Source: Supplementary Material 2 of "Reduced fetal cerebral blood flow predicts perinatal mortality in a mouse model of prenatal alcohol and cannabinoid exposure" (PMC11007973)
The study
Pregnant C57Bl/6J mice were given no drug, alcohol vapour, the cannabinoid agonist CP-55,940, or both daily on gestational days (G) 12-15. Fetal arteries were examined by ultrasound in isoflurane-anaesthetised dams on G11, G13.5 and G16.

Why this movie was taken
It is a Vevo 2100 screen recording labelled "SAC Cohort 10" (SAC: simultaneous alcohol and cannabinoid), "G16 Light Blue", 32 MHz, so after the exposure period. The exposure group is not printed; it is probably a fetus exposed to alcohol plus cannabinoid, and the vessel probably the middle cerebral artery, but both are inferred. Top: greyscale image, depth scale 1-10 mm, with a box of colour Doppler (red and blue are opposite flow directions relative to the probe) and a yellow line whose short bars mark the sampling site. Bottom: pulsed Doppler trace from that site, velocity -110 to 110 mm/s against time, redrawn as a sweep. The time axis, apparently seconds, runs from 0 to about 4.8.

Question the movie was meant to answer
What is the blood flow like at the sampled site in this fetus, and how does it vary over the recording?

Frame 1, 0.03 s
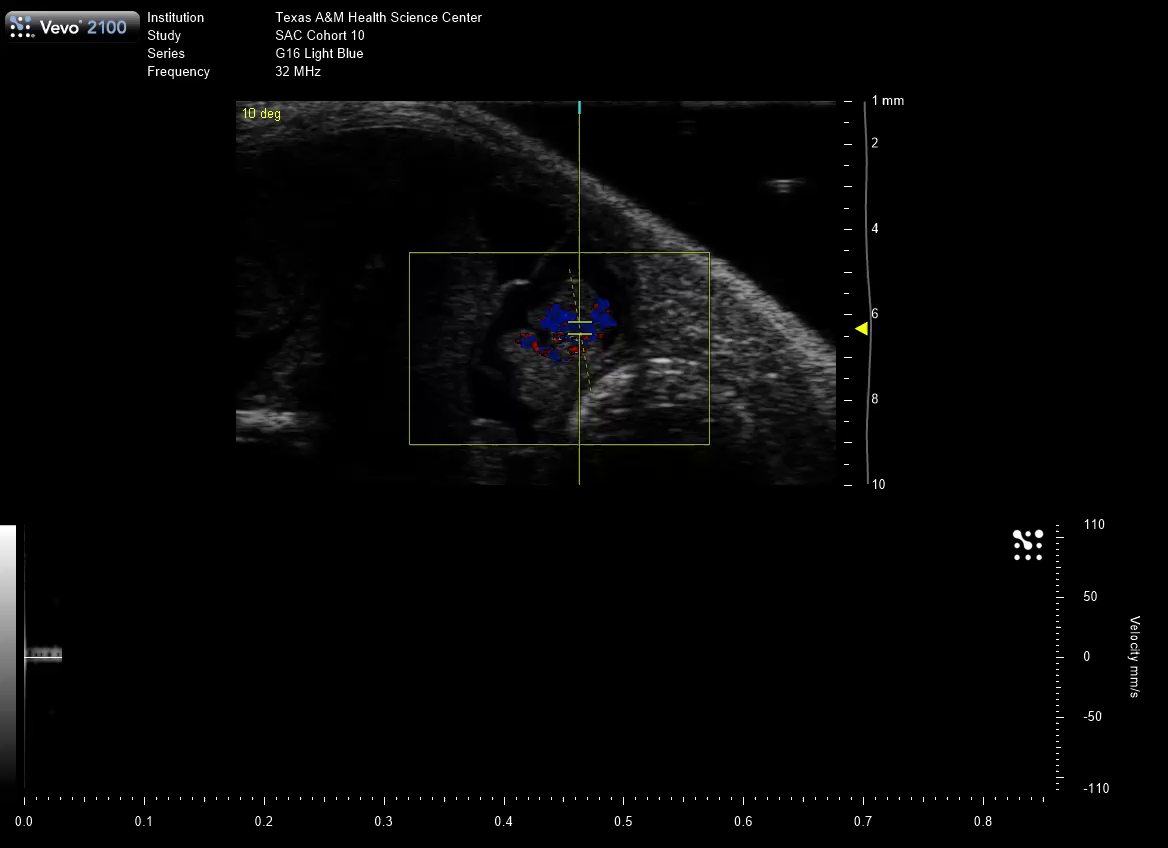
The probe samples soft tissue beneath the dam's abdominal wall, probably a conceptus inside its fluid-filled sac. The tissue is rounded, roughly 2.7 by 3.5 mm, partly ringed by echo-poor space that is likely amniotic fluid, and shows no clear skull. That is small for a fetal head at this age (biparietal diameter about 6.4 mm at E16.5 in CD-1 mice, PMC2527569), so this may be an off-centre cut, another body part or an undersized conceptus. Doppler patches in both directions, mostly one, speckle it without tracing a vessel; they could be moving blood, tissue motion or noise. The sampling site lies on the dominant patch, about 6.3 mm deep; the middle cerebral artery is an unproven identity.

In a fetus the placenta oxygenates the blood, the foramen ovale and ductus arteriosus let most of it bypass the lungs, and each ventricular beat sends a pressure pulse into the cerebral arteries. Flow peaks in systole, and how much persists in diastole depends largely on downstream resistance. Alcohol and CB1 agonists can alter vascular tone, so the recording asks whether flow here is brisk, regular and sustained between beats after probable combined exposure.

So far the trace covers only about 0.03 s, a small fraction of a fetal heartbeat, and shows just slow signal hugging zero, slightly positive. The vessel may be between pulses, or the signal may be slow wall or tissue motion; heart rate, peak velocity and diastolic flow cannot be judged yet.

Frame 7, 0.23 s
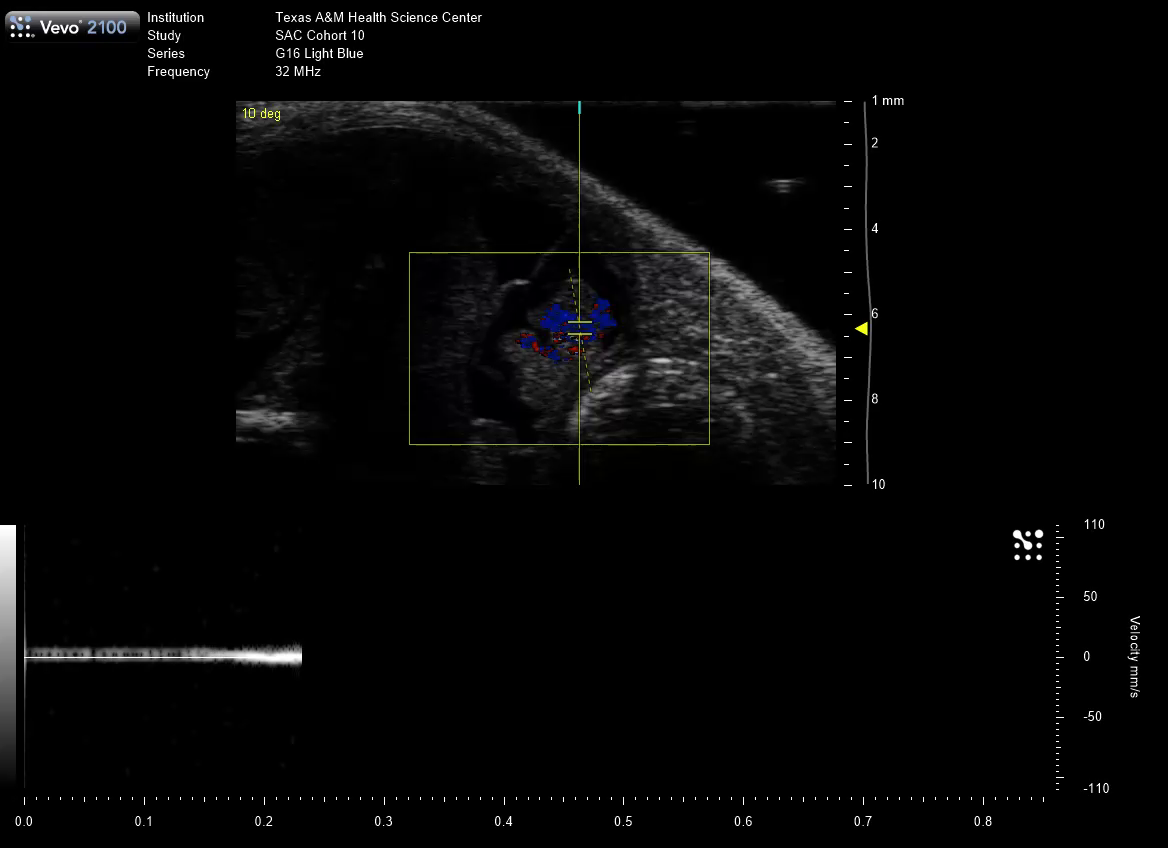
The sampled site still shows no arterial pulse, but something within it starts to move or reflect differently near the end of this stretch. Until about 0.15 s the signal stays a thin band just above zero. It then brightens and widens to straddle zero, staying within roughly ±10 mm/s. Tissue scatters ultrasound far more strongly than red cells do, so an intense, slow, two-way signal is probably vessel wall or surrounding tissue shifting, perhaps with a maternal breath or fetal movement. The foot of a pulse is possible, but no fast systolic jet follows yet.

Fetal mice at this age typically have beats lasting about 0.25-0.4 s, so 0.23 s without a peak could still fit within one long diastole, or the sample volume may be missing the main flow. The Doppler patches have not changed at all, so that image is probably held during the spectral recording and cannot show whether flow is present now.

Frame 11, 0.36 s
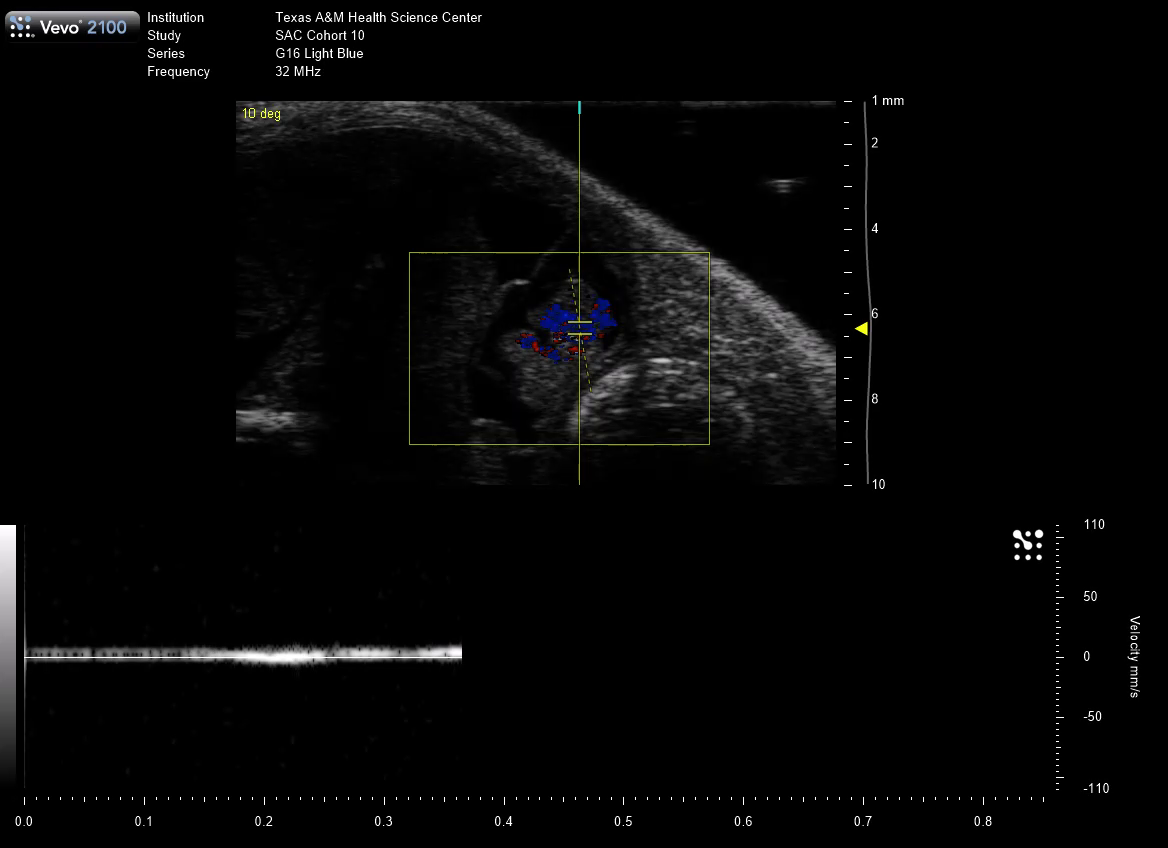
The slow movement at the sampled site passes without launching an arterial pulse, so the earlier idea that it was the foot of a systolic upstroke is now unlikely. The intense signal straddling zero ends at about 0.25 s, having lasted roughly 0.1 s, and the trace returns to a narrow band just above zero, under about 10 mm/s. A brief shift of vessel wall or nearby tissue that then settled fits this better than blood ejected by the ventricle. The band stays brighter than at the start and strengthens again near 0.35 s, perhaps because slightly different tissue now lies in the sample volume, or because slow one-way blood flow is mixed in.

With 0.36 s recorded and no systolic peak, a typical fetal beat should nearly or fully have elapsed. Either this heart is beating slowly, possibly under maternal anaesthesia, or the probe is missing the arterial stream. Absent flow cannot yet be claimed.

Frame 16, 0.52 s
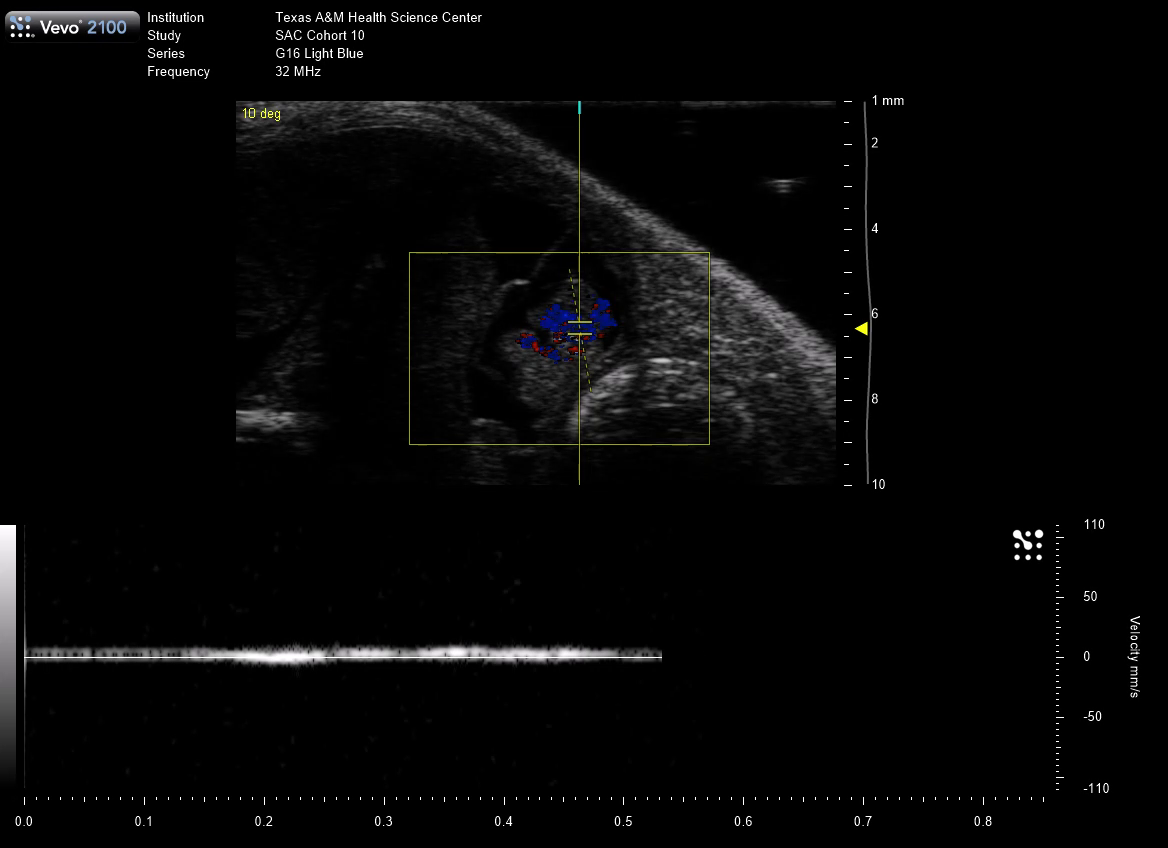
The sampled site goes through a second slow disturbance, again with no arterial pulse. The brightening noted near 0.35 s was its start: the signal peaks at about 0.36 s, stays strong until roughly 0.47 s, then fades by 0.5 s to a thin, dim band just above zero, like the one at the outset. It remains within about 10 mm/s and, unlike the first episode, lies mostly on the positive side. Vessel wall or tissue shifting and then returning would fit this sequence, though slow blood flow could contribute. The fading weakens the idea that different tissue had lastingly entered the sample volume.

The two peaks are only about 0.14 s apart, shorter than a typical fetal beat and closer to an anaesthetised dam's heartbeat, but two unlike episodes cannot establish a rhythm. With about 0.53 s recorded, a typical fetal beat should have elapsed, so poor sampling of the stream, very slow flow or marked bradycardia are now likelier than simply being between beats.

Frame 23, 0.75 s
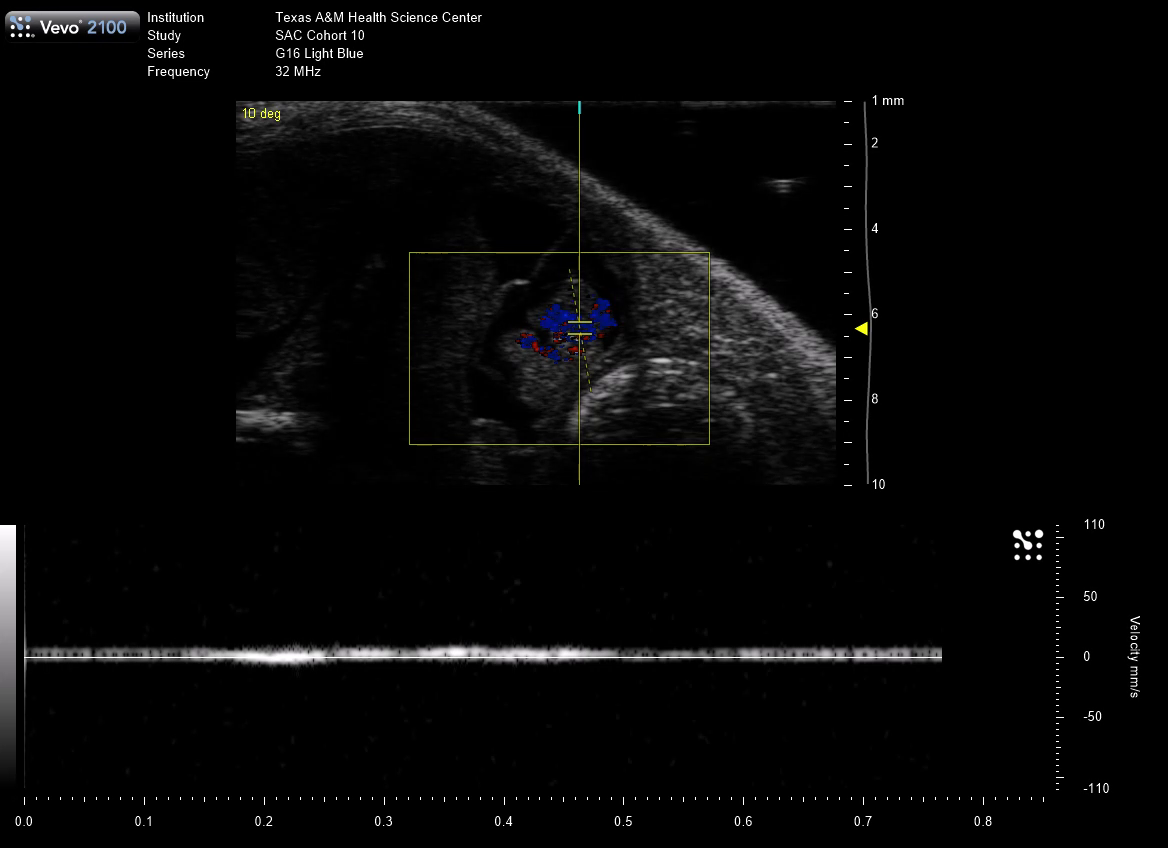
The sampled site settles into a quiet stretch, and the fetus has still sent no detectable arterial pulse through it. The signal stays dim until about 0.59 s, then strengthens modestly and holds as a narrow, steady band just above zero, under about 10 mm/s, to 0.76 s. It has neither the sharp systolic rise nor the diastolic decay of a beating artery, so nearly still tissue, perhaps with slow venous or capillary flow, is the likelier source.

The suggested link to the dam's heartbeat now weakens, because no comparable peaks follow at about 0.50 or 0.64 s. The two earlier disturbances may instead be phases of one movement, such as a maternal breath followed by the pause typical under isoflurane; a similar pair later would support this.

At typical rates, about two to three fetal beats should have passed. Missed arterial flow or severe bradycardia remain possible, and neither can be attributed to drug exposure.

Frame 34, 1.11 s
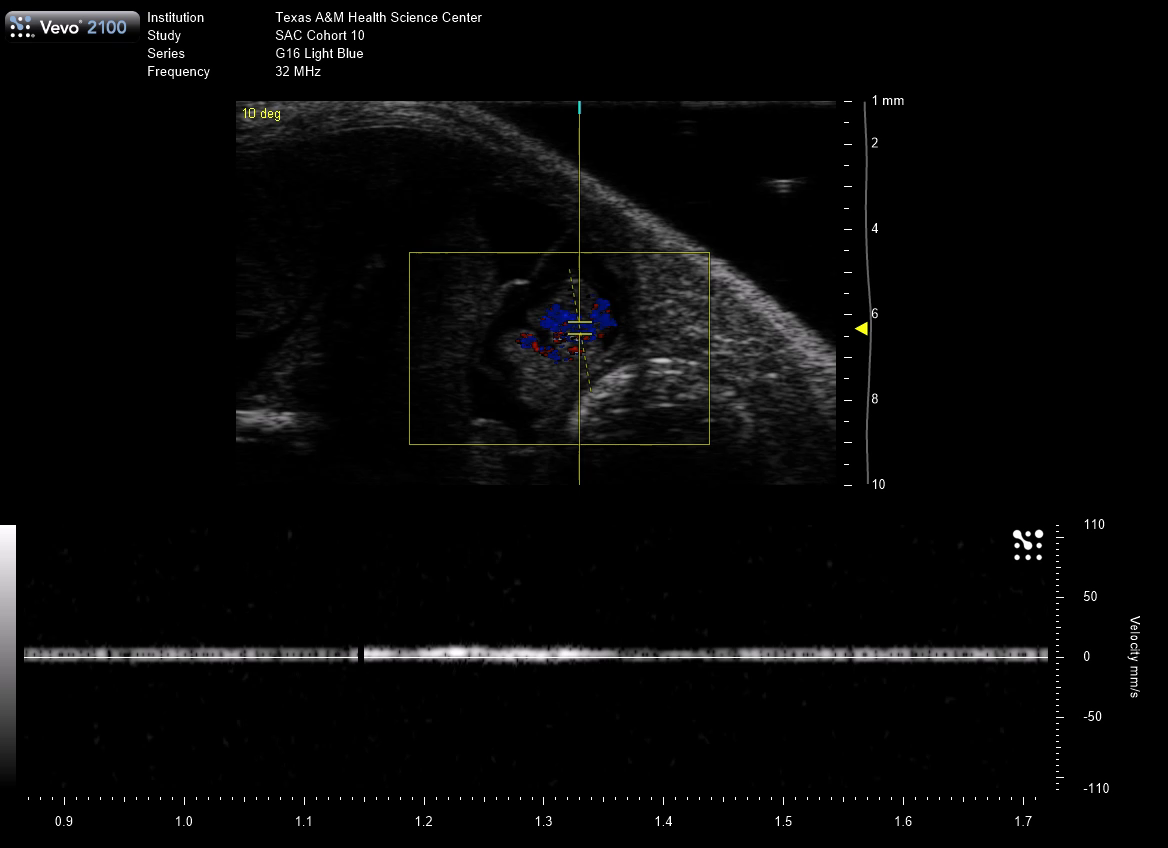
The fetus still sends no detectable arterial pulse through the sampled site, and the surrounding tissue stays nearly still. From about 0.76 to 1.14 s the signal remains a narrow, steady band just above zero, under about 10 mm/s; the brighter stretch beyond 1.15 s is left over from the previous sweep and is not a new movement.

The quiet period has now lasted over 0.6 s, long enough for roughly four or five beats of an anaesthetised dam's heart, so regular maternal pulsation is now an unlikely cause of the earlier disturbances. A maternal breath followed by a long pause still fits, but no second pair has appeared to confirm it.

At typical rates the fetal heart should have beaten about three or four times since the start. Slowing alone would require a rate below about 55 per minute, so a sample volume that misses the arterial stream, or flow too slow or weak to register, now seems likelier than bradycardia.

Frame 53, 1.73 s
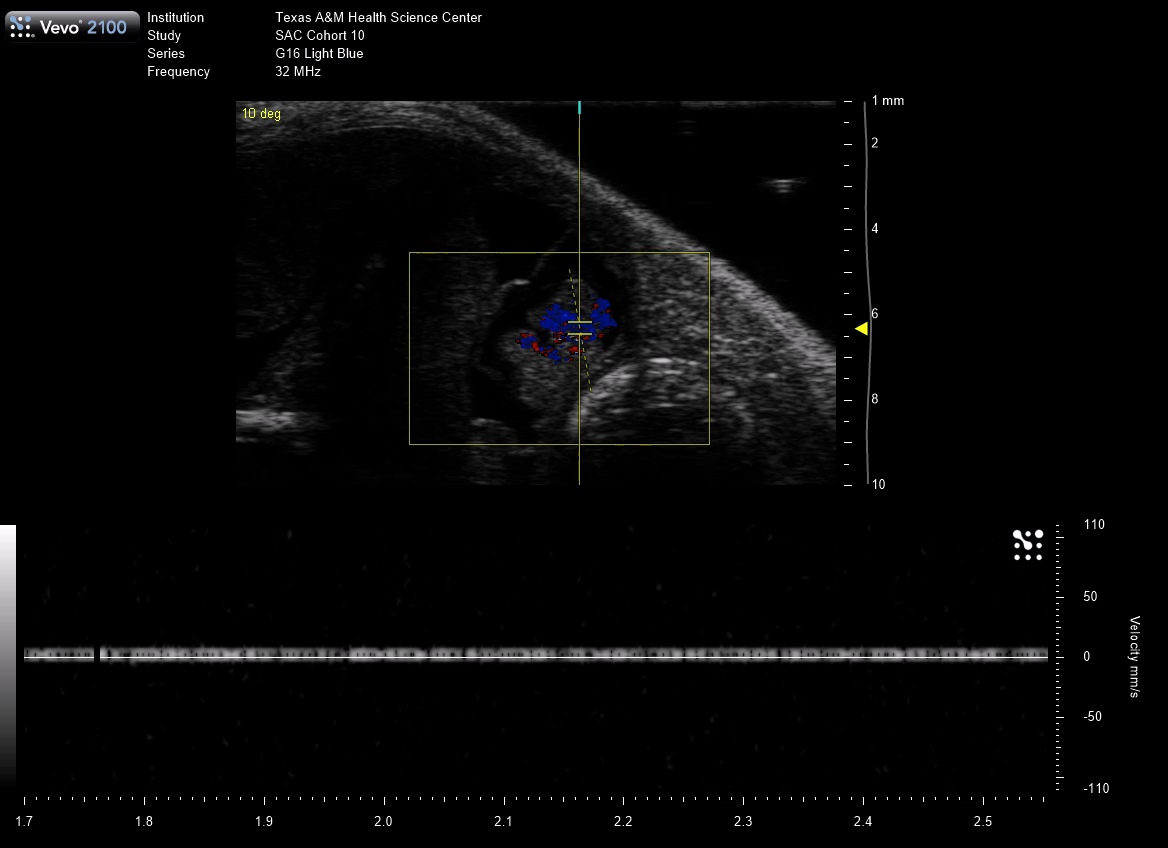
The fetus still delivers no detectable arterial pulse to the sampled site, and the tissue there stays almost motionless. From 1.11 to about 1.76 s the signal holds as a uniform narrow band just above zero, under about 10 mm/s, without a systolic rise or diastolic decay. A signal this constant fits stationary tissue or residual clutter better than arterial flow, though slow, non-pulsatile venous or capillary flow could contribute.

A typical fetal heart would have beaten four to seven times since the start, and slowing alone would now require a rate below about 34 per minute. A missed stream, very weak flow and a failed circulation would all look like this, and a held Doppler image cannot tell them apart.

The maternal-breath idea remains open. No second pair of disturbances has followed the one that began near 0.15 s, which would imply fewer than about 38 breaths per minute. That is slow, since deep isoflurane anaesthesia in mice has been set at 40-45 (PMC10769950), but another dam in this study breathed at 34 per minute on her monitor. An isolated fetal, maternal or probe movement is also possible.

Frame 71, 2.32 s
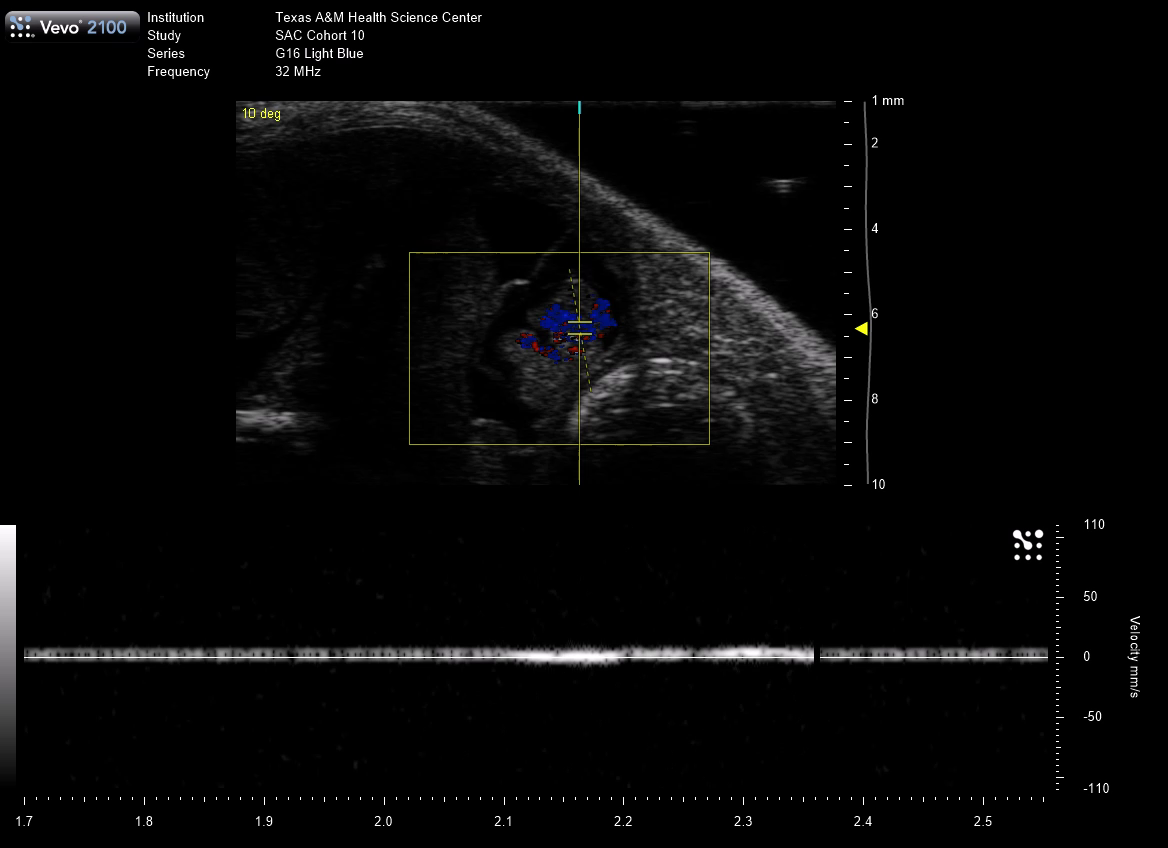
The tissue at the sampled site goes through a second pair of slow movements that closely repeats the first, which strengthens the maternal-breath explanation. After quiet lasting to about 2.1 s, the signal brightens and straddles zero until roughly 2.2 s. It dims briefly, then strengthens again on the positive side from about 2.27 s, peaking near 2.31 s. The order, directions and 0.15 s spacing match the earlier pair, all within about 10 mm/s.

The pairs begin about 1.95 s apart, or roughly 31 per minute. This would suit a deeply anaesthetised dam whose diaphragm shifts the uterus briefly, then pauses, although fetal breathing movements cannot be excluded. In a separate live recording of this tissue, the whole sac and the maternal tissue beside it shift together by about 1 mm at regular intervals, then return, as breathing would make them do. Two cycles here give only one interval; a third pair near 4.05 s would be the test.

Blood still produces no systolic jet here, although a typical fetal heart would have beaten six to nine times. A paired, slow wall-like motion at this rate is unlikely to be the fetal pulse, so arterial flow remains unmeasured.

